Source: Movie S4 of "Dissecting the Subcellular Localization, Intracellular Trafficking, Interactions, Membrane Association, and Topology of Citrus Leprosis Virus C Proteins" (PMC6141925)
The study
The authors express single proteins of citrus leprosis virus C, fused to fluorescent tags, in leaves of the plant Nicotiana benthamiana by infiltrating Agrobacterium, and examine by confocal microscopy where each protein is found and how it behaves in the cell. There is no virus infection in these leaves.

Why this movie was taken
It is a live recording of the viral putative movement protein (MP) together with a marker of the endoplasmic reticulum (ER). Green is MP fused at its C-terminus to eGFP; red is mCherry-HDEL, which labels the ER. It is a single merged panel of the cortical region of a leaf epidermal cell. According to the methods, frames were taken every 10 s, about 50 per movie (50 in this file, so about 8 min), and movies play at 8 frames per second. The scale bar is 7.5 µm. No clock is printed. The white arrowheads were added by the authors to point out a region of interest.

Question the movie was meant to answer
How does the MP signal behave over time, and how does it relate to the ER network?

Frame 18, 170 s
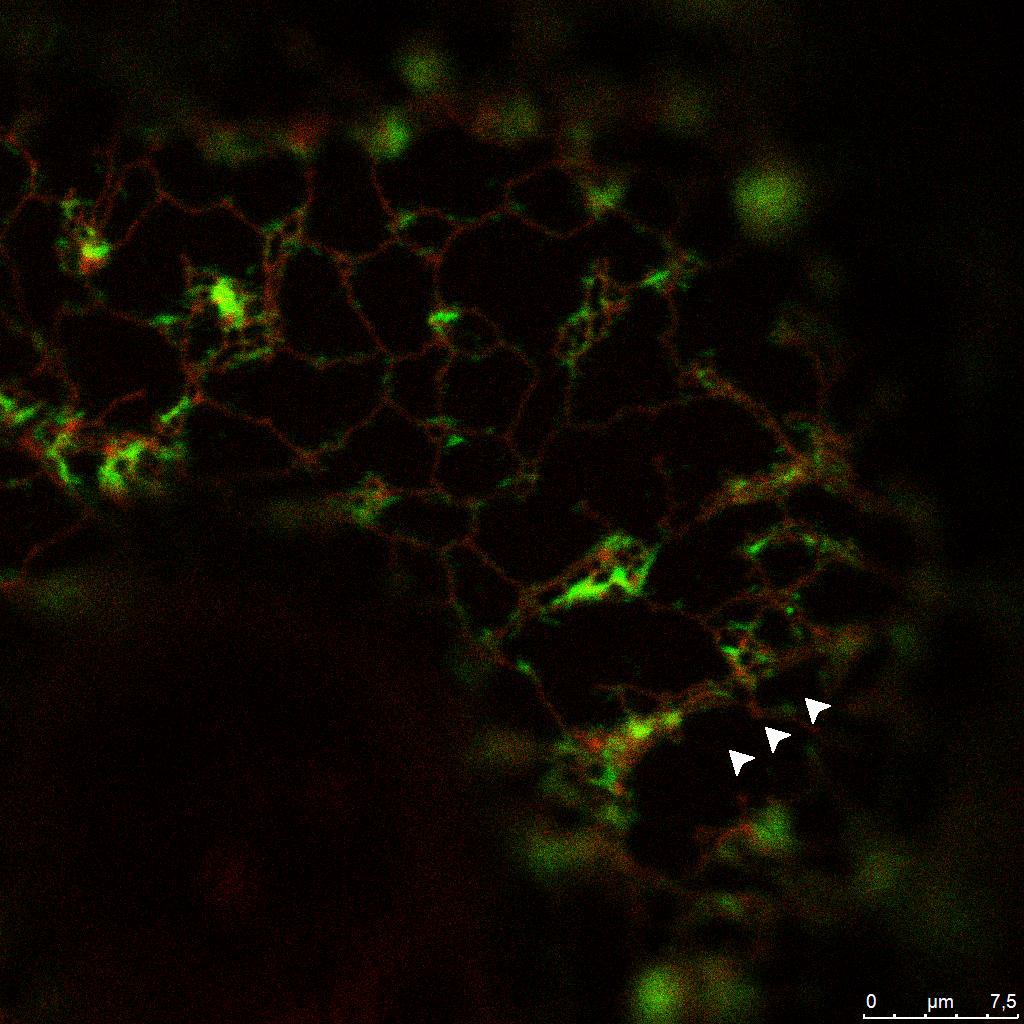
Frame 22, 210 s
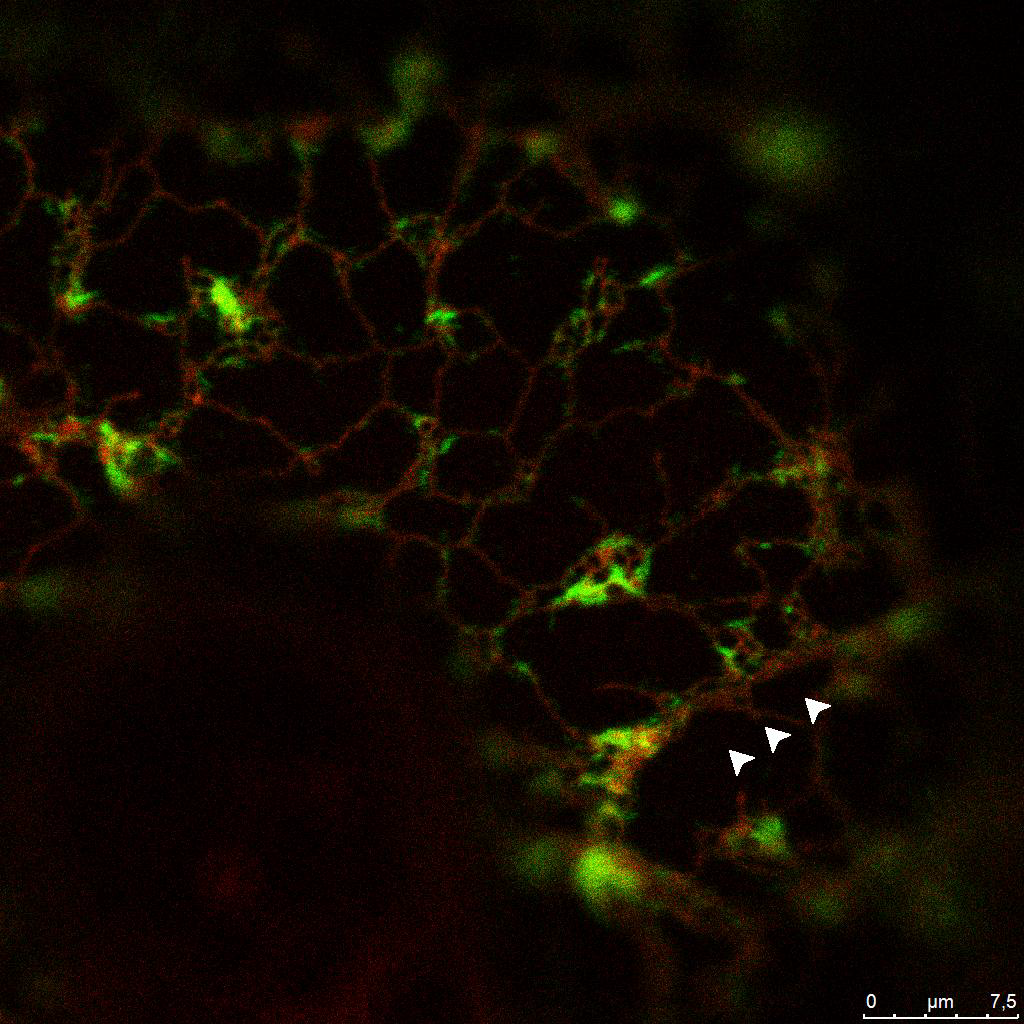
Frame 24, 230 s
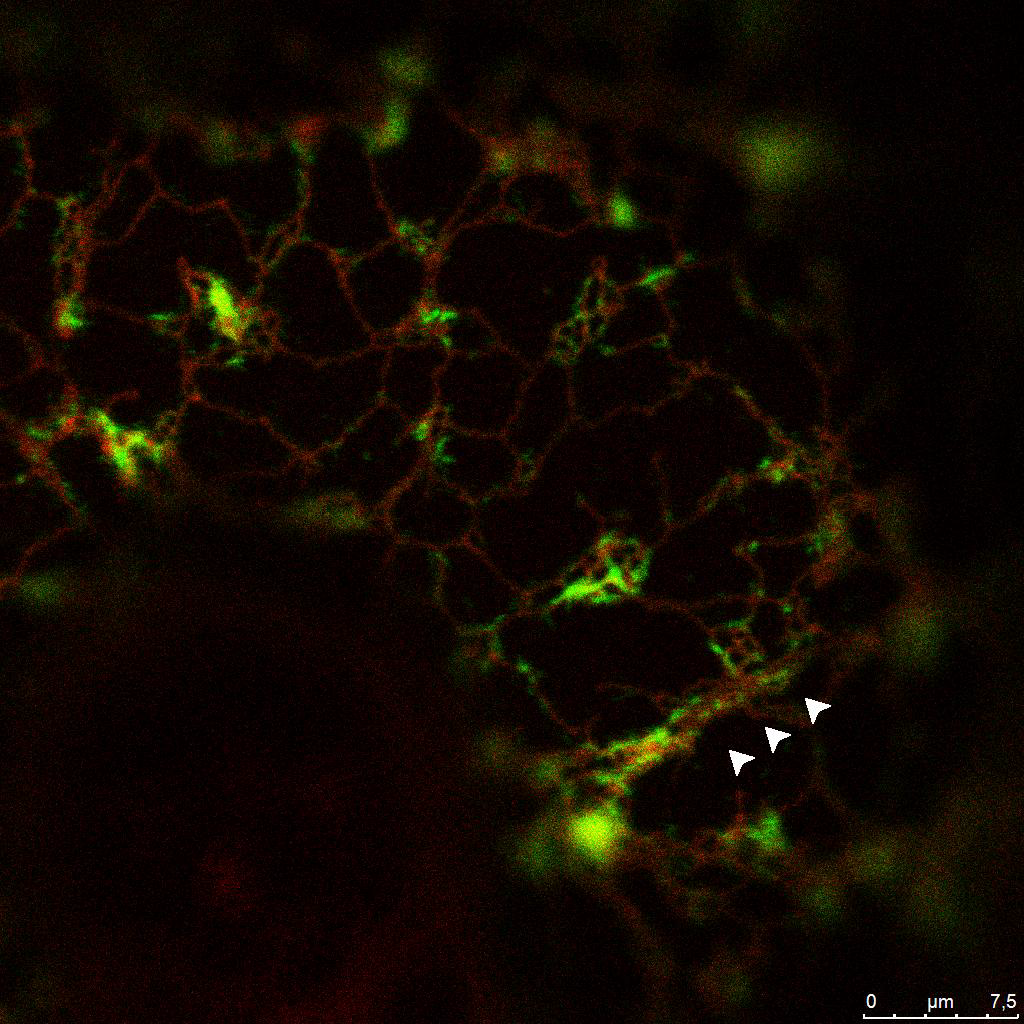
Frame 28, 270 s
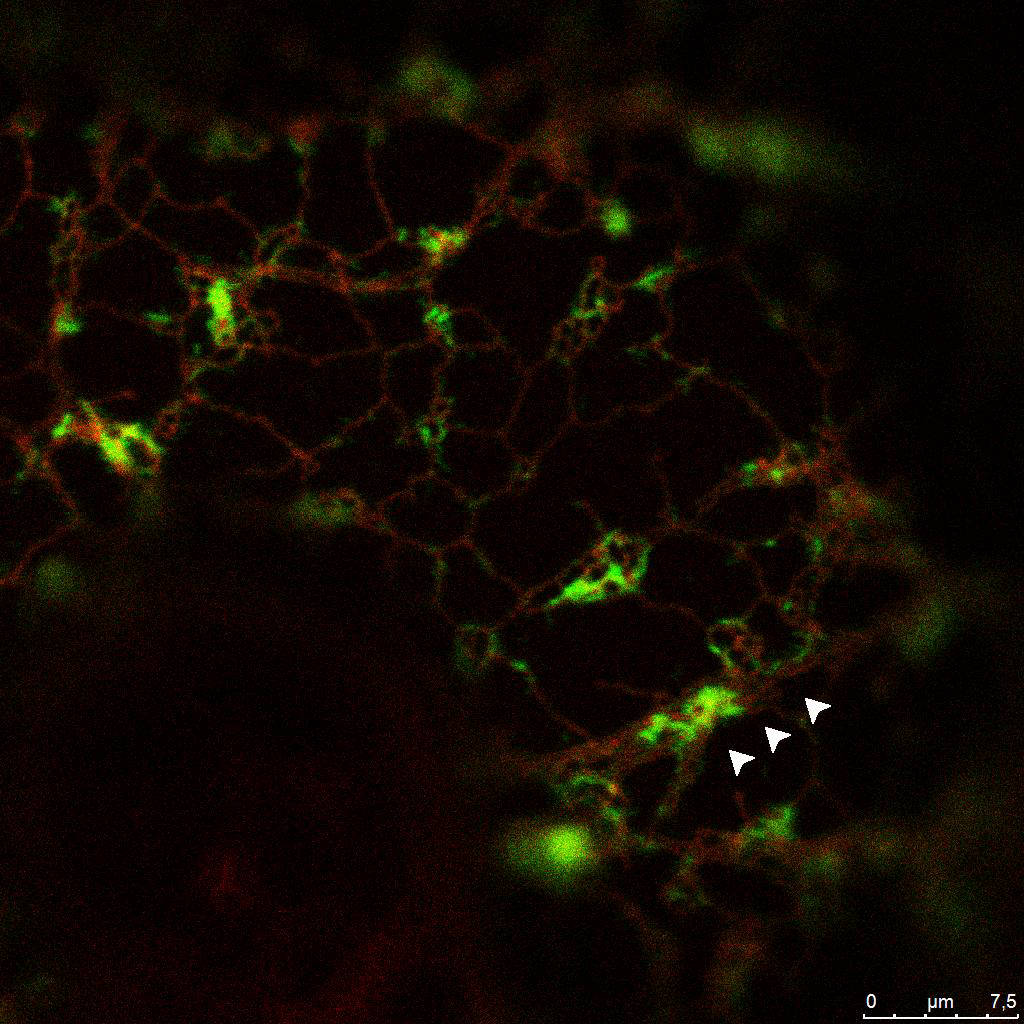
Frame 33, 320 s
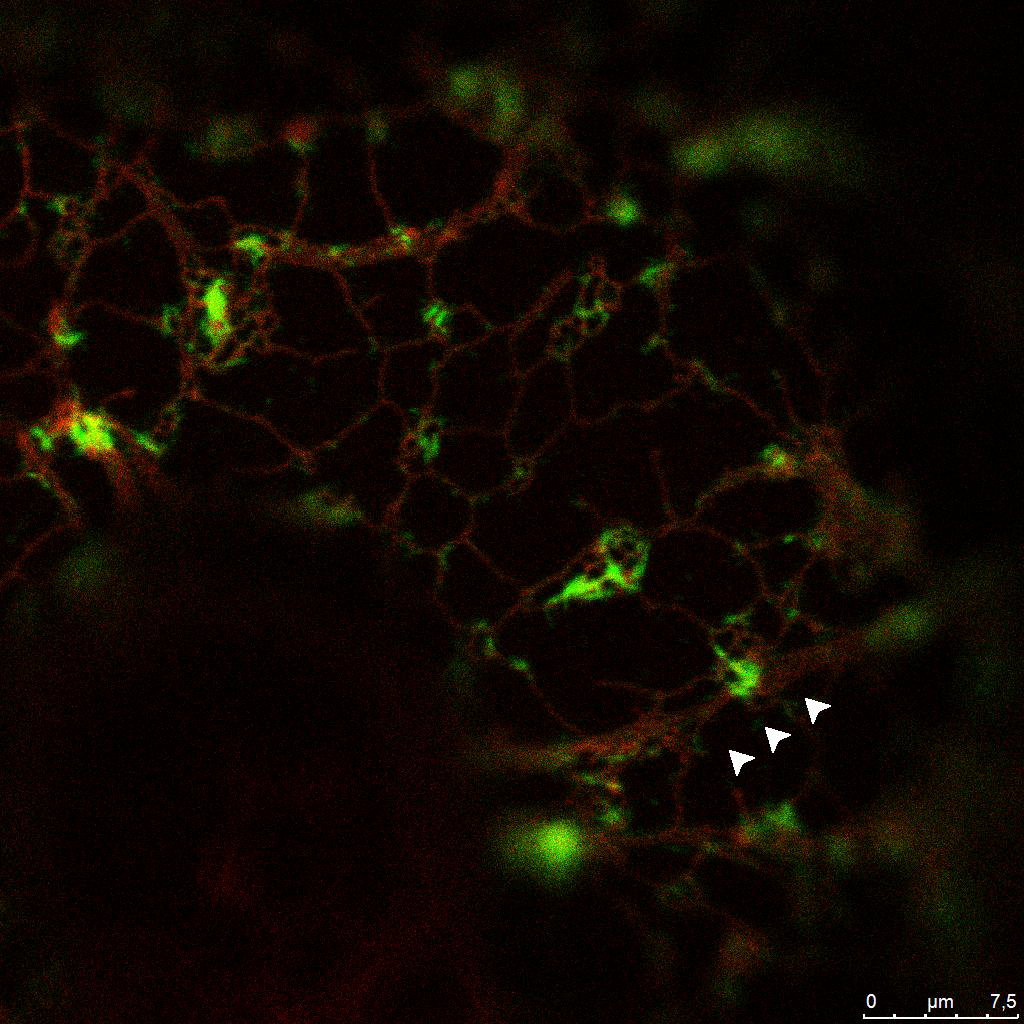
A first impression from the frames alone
A fixed MP bar changes from one line to parallel stripes and then a ring-like stack without leaving its site. Seen: from 0 to about 180 s the site is one short MP line with very little HDEL. From about 190–230 s extra lines appear beside it. By 250–330 s it is a pile of short parallel stripes, and from about 360 s a rounded striped or ring-like group about 1.3 µm across, still at the same place. Inference: the site seems fixed while the MP structure on it is rebuilt. MP may be adding membrane layers or stacking ER, as organised smooth ER (OSER) does when cytosolic GFP-type tags dimerise (established for other ER membrane proteins). Other options are a wrapped organelle turning face-on, or MP spreading at an ER–plasma membrane contact or pit field. Stripes along the scan direction could also come from an object jittering between scan lines, so the fine structure needs caution.

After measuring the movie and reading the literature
One viral protein bar reshapes on the spot
In one plant cell, one short bar of viral movement protein on a knot of the cell's membrane network changed over about two minutes from a nearly straight, slightly kinked line into slanted stripes packed side by side, more likely by refolding than by stacking new layers, although the cause was not tested.

What cannot be tested comes first: the movie is one optical plane with no organelle or contact-site marker, so cause and mechanism stay open. The finding rests on one bar in one cell.

In leaf cells making the citrus leprosis virus movement protein (MP), a bright bar lies on a junction of the cortical ER. The first reader saw it become parallel stripes and a ring-like stack, and suggested added membrane layers.

The shape change is real. The bar goes from about 1.6 by 0.5 um to 1.3 by 0.9 um, and its stripes turn from 12 to about 50 degrees, mainly between 200 and 300 s. The late stripes are oblique to the scan rows and repeat between frames at correlations of 0.83-0.95, so jitter and noise do not explain them. Of three isolated bars followed in this movie, only this one packs into stripes; the right bar keeps its direction and the bar below wanders without striping.

The description needs correction. The early bar is already a shallow zigzag that two rods fit twice as well as one; later the rods are steeper and closer. Total green stays flat. The site is not strictly fixed: bar and ER node shift left together by 0.7-0.8 um. The ring is an open loop.

I read this as an attached, kinked filament or pair of rods folding side by side, about 50%. Evidence against a pure refold is that other MP structures dim by 35-44% while this one does not, so recruitment or a move into focus is possible, and a faint third arm appears late. A wrapped organelle tilting towards face-on is the main rival, about 22%. A dark HDEL-rimmed core underlies the bar, but ordinary ER sites score similarly. OSER-like stacking is less likely, about 12%.

A thick ER strand passes during the turn, but the angle starts to change about one frame before the strand is clearly detected and goes on as it leaves. It is a possible trigger, not a shown cause.

In the MP-only movie, one of four windows shows rod to double line to Y before fading, a weak second case; the p29 movie cannot test it.

The paper reports static and fragmenting MP aggregates, and its figures of MP (2, 3, 4, 6, S2, S3) show no refolding. The nearest opened parallel is tubular peroxisomes contorting in place within plant ER. This is a modest new case of a known kind; a z-stack with Golgi and peroxisome markers would separate folding from tilting.

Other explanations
1. One rigid body (wrapped organelle or plate) tilting from edge-on towards face-on, about 22%. For: long axis shortens while short axis grows; an HDEL-poor core is present early; lack of dimming could mean entry into focus; MP intertwines with Golgi (Fig. 4b). Against: a two-segment zigzag already exists and its segments steepen gradually. A z-stack would be needed; not excluded.

2. New MP layers or stacked ER (OSER-like), about 12%. For: relative gain of green against dimming neighbours, late third arm. Against: no absolute gain; red under the bar 33-41 (f5-17) and 36-46 (f32-50), no clear rise; paper finds no ER restructuring by MP and no MP self-interaction by BiFC. No EM.

3. Separate rods gathered or exchanged at the node, about 8%. Two rods are resolved early; single-plane data at 10 s cannot tell them from one filament.

4. Spread at a plasmodesmal pit field or ER-plasma membrane contact, about 5%. MP marks plasmodesmata at cell edges (Fig. S3), but there is no marker here.

5. Scan jitter, codec or saturation artefact, under 3%. Stripes oblique and reproducible; red rises with green across the mesh.

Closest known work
Nearest opened: PMC3721060 (passages). Tubular peroxisomes enmeshed in plant ER 'undergo considerable contortions' while confined to a small ER region, with ER rearrangement. Same in kind: an elongated object deforming in place on cortical ER. Different: an organelle in Arabidopsis, not a viral protein aggregate.
PMC6141925 (source, passages opened): same protein and movie; static and fragmenting aggregates, no refolding at a node.
PMC7859179 (passages opened): cilevirus MP-eGFP forms short tubules at protoplast surfaces; no folding over time on ER in the passages read.
PMC8430881 (passages opened): HMGR-GFP OSER bodies at ER junctions, dynamic, growing by added ER membrane; differs because no absolute gain is seen here.
Search hits only: PMC7922530, PMC7672204, PMC7094074.
Left as new: one MP bar repacking from a shallow zigzag to oblique stripes on a shifting ER node.

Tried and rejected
Scan jitter: rejected by oblique, repeating stripes; a row-to-row tubule test was too noisy to count. Automatic ring tracking in a check lost the site in many frames and its radial fractions are discarded; a check replaced it. A special ER ring at this site: not supported. Conserved contour length: not shown. Local phase correlation for ladder and right bar failed. A check used wrong coordinates for comparison bars; repeated correctly in a check, where 'upR' and 'lowR' are blurred or merged regions and 'leftclump' switched object, so only site, right, below and patch are used; the 'below' bar is faint and reorients erratically throughout without forming stripes. Strand as cause: strengthened by overlap in time, weakened by the angle leading by about one frame.

